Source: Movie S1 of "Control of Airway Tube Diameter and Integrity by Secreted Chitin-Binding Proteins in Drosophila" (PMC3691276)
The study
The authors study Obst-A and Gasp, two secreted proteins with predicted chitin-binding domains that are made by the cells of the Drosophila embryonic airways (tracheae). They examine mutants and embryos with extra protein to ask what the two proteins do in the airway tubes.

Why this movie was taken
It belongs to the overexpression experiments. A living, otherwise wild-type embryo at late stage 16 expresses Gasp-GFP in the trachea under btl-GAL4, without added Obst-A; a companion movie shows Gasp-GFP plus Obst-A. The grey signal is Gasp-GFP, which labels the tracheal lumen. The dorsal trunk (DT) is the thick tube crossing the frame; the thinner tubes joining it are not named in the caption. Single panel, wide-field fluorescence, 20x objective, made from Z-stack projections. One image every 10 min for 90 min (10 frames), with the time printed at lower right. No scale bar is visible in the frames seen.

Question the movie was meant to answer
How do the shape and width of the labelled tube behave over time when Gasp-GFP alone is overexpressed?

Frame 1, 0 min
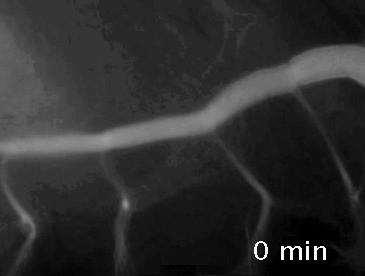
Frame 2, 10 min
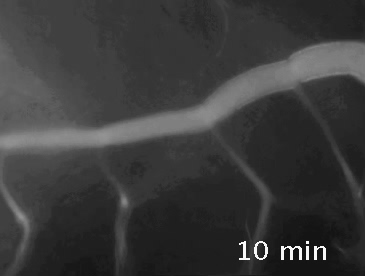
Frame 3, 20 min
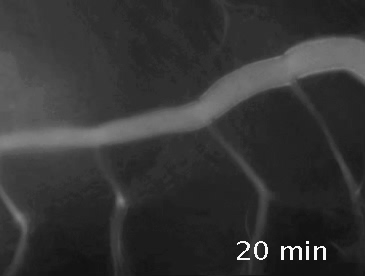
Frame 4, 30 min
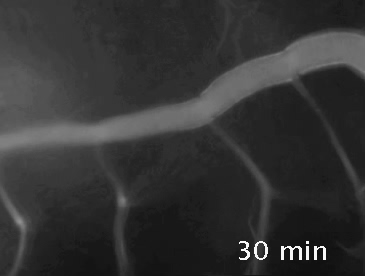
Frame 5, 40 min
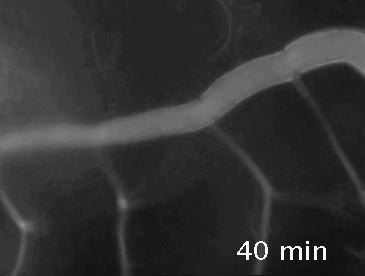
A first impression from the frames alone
Rapid, smooth widening of the trunk lumen followed by an abrupt plateau. Frames: the middle segment gains roughly a quarter to 30% in width over 40-50 min. Its neighbours gain less, and all segments then hold their calibre to 90 min. No segment balloons. Knowledge: most diametric growth in wild-type trunks is reported earlier and more slowly, so a late burst with a clear stop is unexpected at late stage 16. Inference: it may be a late expansion step, an effect of surplus Gasp softening the luminal matrix, or an oval lumen turning its broad side to the objective as the embryo rolls. The last is weakened because the trunk moves back ventrally by 90 min without narrowing.

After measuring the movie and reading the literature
Fly airway looks wider, then levels off
In one living fly embryo making extra Gasp protein, all four measured stretches of the main airway looked 8 to 29% wider after 40 minutes and then nearly stopped, but a slow roll of the embryo has not been ruled out.

What could not be tested comes first: there are no cross-sections over time, no membrane marker, no inert-GFP movie and no second Gasp-only embryo. And one test I could run went partly against growth. The bow of a side branch, a rough sign of embryo pose, rises together with trunk width (rho 0.94 over ten frames).

What is seen: in this one embryo, 4 of 4 trunk segments look wider at 40 min, by 17, 29, 17 and 8%, and their mean slopes then fall to under a quarter. The middle segment goes from 21.2 to 27.5 px and ends at 28.2. Two segments still creep upwards. The faint skirts broaden on to 80-90 min, and at a high threshold the segment right of the bend narrows slightly. So 'plateau' holds at half-maximum, not at every threshold. No segment balloons.

Strong artificial blur gives 23.75 px and clipping 22.75 px, too little to explain the middle segment. Its length between branch points rises 2% by 40 min and 4% by the end, so the apparent change is mainly in width.

Growth or roll? At 90 min the branch slope, and at 80 min the trunk position, are close to those at 0 min, yet the tube stays wide. Fixed sections in the paper look roughly round. These favour growth. The bow correlation, the shift of the trunk and an integrated signal that does not rise (middle 1669 to 1561, right of bend down 22% by 40 min) favour roll or dilution. I put growth near 70% and roll near 22%.

The companion movie, with Obst-A added, is another genotype. Its 3 of 3 segments are wider at 40 min, but they gain little in the first 20 min; two balloon and collapse, and none repeats the plateau. It shows that the method sees clear dilation. It neither repeats nor controls this event.

The paper reports a minor effect of Gasp alone and no width curve; Fig 7b seems to show the wide state. The nearest work reports wild-type trunks growing 0.71 um/h at stages 13-15. A rough scale puts the change here near 5.3 to 6.9 um, about three times faster. But ordinary growth in a slightly young embryo remains the simplest reading, as fixed wild types reach 5.4-6.2 um.

Verdict: the projected widening and slowing are real measurements; true growth is likely; any role for Gasp, and what stops the widening, are untested.

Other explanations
1. Oval or bent lumen turning towards the lens: about 22%. For: branch 3 bow tracks width; trunk moves up about 10 px by 30 min and back; integrated signal does not rise. Against: branch slope and trunk position return by 80-90 min without narrowing; bow moves from 6.4 to 8.1 px at 70-80 min with B width unchanged; fixed y-z sections look roughly round, but at stage 16.1 and in other embryos.
2. Focus, saturation, display scaling or label moving outwards within a fixed tube: about 8% as the whole cause. For: flattening profile tops and changing edge sharpness; no membrane marker. Against: simulated blur gives at most +12%, clipping at 110 +7%. They may add some percent, most of all in the faint skirts.
3. Gasp softening the matrix: a mechanism inside the best explanation, untested. Against a strong effect: only about 7% of btl>Gasp-GFP embryos (n = 12) are scored as dilated in Fig 7d.

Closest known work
Nearest: PMC2276865 (passages opened). Live wild-type trunk diameter grows 0.71 um/h from late stage 13 to stage 15, begins at stage 14 and is nearly complete in 3.5 h. Same kind of radial growth; here it is labelled later and roughly three times faster by an uncertain scale. Its curve was not viewed.
PMC3691276 (source, opened): same movie, minor effect of Gasp alone; no curve or plateau.
PMC10808230 (passages): live diameter and length around stage 15; actin orientation goes with expansion and not elongation. No surplus Gasp; curve not viewed.
PMC3410870 (passages): Tenectin dilates the hindgut lumen by dose without a length change. Different protein and mainly another organ.
PMC10564452, PMC6522504, PMC4304712, PMC6333334, PMC10597583, PMC4103782 (passages): no matching time course in the passages read.
Left as new: only a projected width curve and slowing in one Gasp-GFP embryo labelled late stage 16.

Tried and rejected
Blur, clipping, black floor, gamma and threshold as sole cause: too small. Magnification: rejected. Automatic midline in segment D wandered; replaced by fixed lines. My earlier statement that D's gain was not sustained: window-dependent, corrected by a check. My earlier reading of S2 as sharing the same expansion phase: dropped, since S2 gains little in its first 20 min. Nearly constant integrated signal: true at best for B, not for A or C. Fig 7b overlay: file not on disk. Searches in checks showed no time course of this event in titles and openings.

